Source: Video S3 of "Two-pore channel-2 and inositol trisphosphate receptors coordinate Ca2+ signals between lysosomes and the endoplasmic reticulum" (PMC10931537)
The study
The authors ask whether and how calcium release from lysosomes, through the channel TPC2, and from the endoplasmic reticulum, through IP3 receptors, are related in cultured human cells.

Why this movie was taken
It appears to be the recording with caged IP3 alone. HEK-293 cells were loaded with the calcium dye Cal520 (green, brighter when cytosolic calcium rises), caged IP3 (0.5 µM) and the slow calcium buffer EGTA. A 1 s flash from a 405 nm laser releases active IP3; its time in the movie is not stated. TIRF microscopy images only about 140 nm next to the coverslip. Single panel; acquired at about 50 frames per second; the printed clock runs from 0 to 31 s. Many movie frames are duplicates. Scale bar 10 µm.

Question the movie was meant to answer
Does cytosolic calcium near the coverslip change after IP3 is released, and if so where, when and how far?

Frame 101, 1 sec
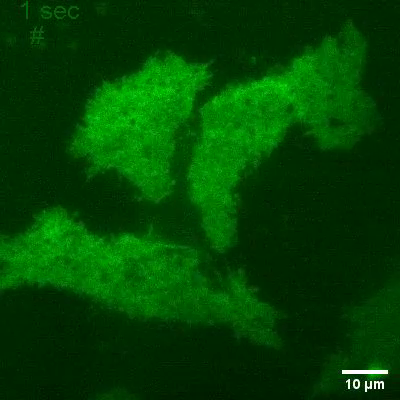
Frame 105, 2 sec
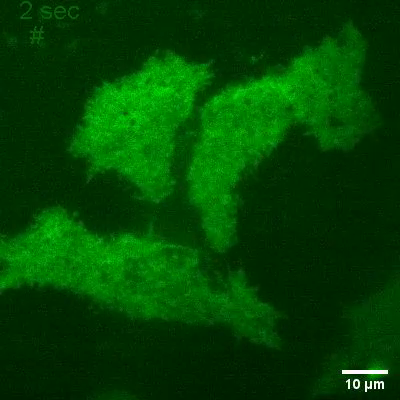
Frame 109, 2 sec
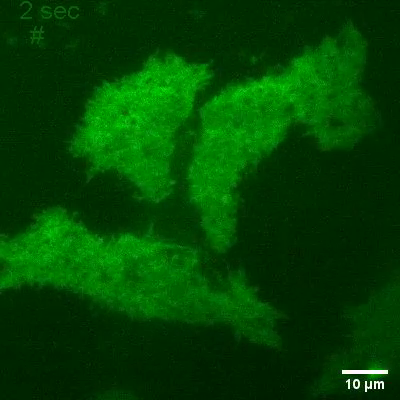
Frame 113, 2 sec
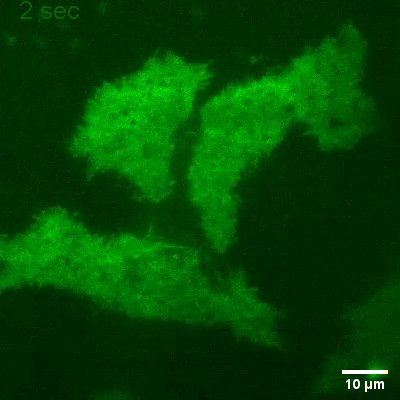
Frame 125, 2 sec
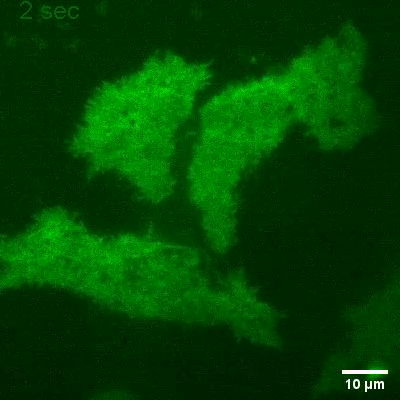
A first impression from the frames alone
Puffs become more frequent over 30 s after a single presumed flash instead of running down. Seen: the notes count about 8 puffs in 2-12 s, 20 in 12-22 s and 30 in 22-32 s. Known: natural IP3 is metabolised within seconds, whereas a slowly degraded analogue would persist. Inference: persistence explains sustained firing but not a threefold rise. Candidates are progressive refilling or overfilling of the ER, slow loss of inhibition, continued uncaging or phototoxicity from imaging light, spread of IP3 from deeper cytosol, or growing TPC2 input if the agonist is present.

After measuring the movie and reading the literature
Calcium puffs dip, then persist, after one flash
In one movie of three cells, after one flash that releases a long-lived IP3 mimic, local calcium puffs fire, dip for about six seconds and then carry on at a steady rate; there are more late than early here, but not in four related movies.

The tests that would settle this finding, a second IP3-alone movie and a movie without a flash, do not exist here. What follows rests on one movie with three cells.

Calcium puffs are brief, local releases from small groups of IP3 receptors. The first reader saw them become about three times more common over 30 s after one flash, and asked why they did not run down.

The puffs are real: a detector found 114 at a threshold where the inverted movie gave none. Its count of strong events, 8, 19 and 24 in successive windows, is close to the reader's 8, 20 and 30. All three cells have more late than early, and a shuffle preserving each site's bursts gives p of 0.001 to 0.006.

The description as a steady climb is not supported. At the middle threshold, firing runs at 2.9 per second just after the flash, 0.8 between 6 and 12 s, then 3.7 and 3.6. Artificial puffs show that the detector misses more in the first four seconds. Corrected for that, firing right after the flash is about as high as later, and the late excess shrinks to about 1.8-fold (inference). Collapsing repeat firing at one site makes it marginal or absent. The dip is unusual by a scan test, p 0.005 to 0.034, but it was chosen after the event and is shallower when small puffs are counted.

The rise repeats in none of four countable movies. With TPC2-A1-P, which the authors report has no effect on IP3 responses, counts are 23, 13, 20; with TPC2-A1-N they fall, 70, 38, 49; two agonist-only movies do not rise. Against my reading, example traces in Figure 4B look busier later.

Why puffs persist has a ready explanation, though it was not tested here. The paper uncaged ci-IP3, whose product stays elevated for minutes, and weak photorelease is known to give puffs without a global response. Figure 4A shows this field, labelled IP3 alone, still puffing at 87-90 s, which makes a hidden agonist unlikely. The paper plots no rate against time; Figure S4 gives only event kinetics.

I read the late excess as a brief dip in a small sample. Chance, short inhibition, store refilling, continued uncaging and light damage all remain untested as causes. Several IP3-alone recordings counted at full frame rate would decide. Until then this is an ordinary case of sustained puffing.

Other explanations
- Detection changing with time: explains part of the excess (ratio about 2.2 to 1.8 after correction); as the whole cause about 7%. For: early sensitivity lower, sharpness rose. Against: sensitivity is flat from 6 s, so it does not make the dip.
- Slow calcium build-up or store refilling: about 12%. For: small calcium elevations raise puff frequency; single-site IP3 and N+IP3 traces in Figure 4B look busier later. Against: mean cell fluorescence falls after the flash (confounded by bleaching); rate flat from 12 s. Store content untested.
- Continued uncaging or phototoxicity from imaging light: about 8%. Against: S4 and S5, also loaded with caged IP3, do not rise. Untested by a light-only control.
- Hidden TPC2 agonist: about 2%. Against: Figure 4A labels this field IP3 alone; S4 falls.
- IP3 spreading from deeper cytosol: about 3%. Against: flash is uniform; diffusion takes seconds (established knowledge).
- Unresolved: remainder.

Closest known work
- PMC7253181 (opened), nearest: HEK-293, Cal520, TIRF, caged i-IP3. Same: weak photorelease gives puffs without a global rise; i-IP3 stays elevated for minutes; puffs persist through prolonged slow responses. Differs: fluctuation signals, calcium-free medium; no dip then plateau in the passages read; its figures were not viewed. What is left as new is only the dip and plateau, in one movie.
- PMC5702060 (opened): ci-IP3 in HEK-293, 8 s recordings, i-IP3 slowly metabolised. Too short for this time course.
- PMC6127726 (opened): 40 s recordings after ci-IP3, but about 10 s effective in wild-type cells; overall frequency and sites.
- PMC9971896, PMC8302619: abstracts only; puff termination and site licensing.
- PMC10931537: source, opened.

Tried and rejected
- Inverted detection: 0 false events at z>=6, 11 at z>5, so z>5 was not used.
- First injection test: too few per window to judge a trend; replaced by the larger one, which showed lower early sensitivity.
- Half frame rate to match S4: 18/31/22 at z>6 and 9/18/16 at z>8; late excess weaker.
- Drift, noise, bleaching: too small or flat.
- Left-edge site: removal leaves 16/36/31.
- Growing amplitude: modest change only, 0.125 to 0.154 dF/F at z>7, and 0.12 to 0.144 at z>6.
- S6: detector invalid.
- Phototoxicity search: nothing on puffs.

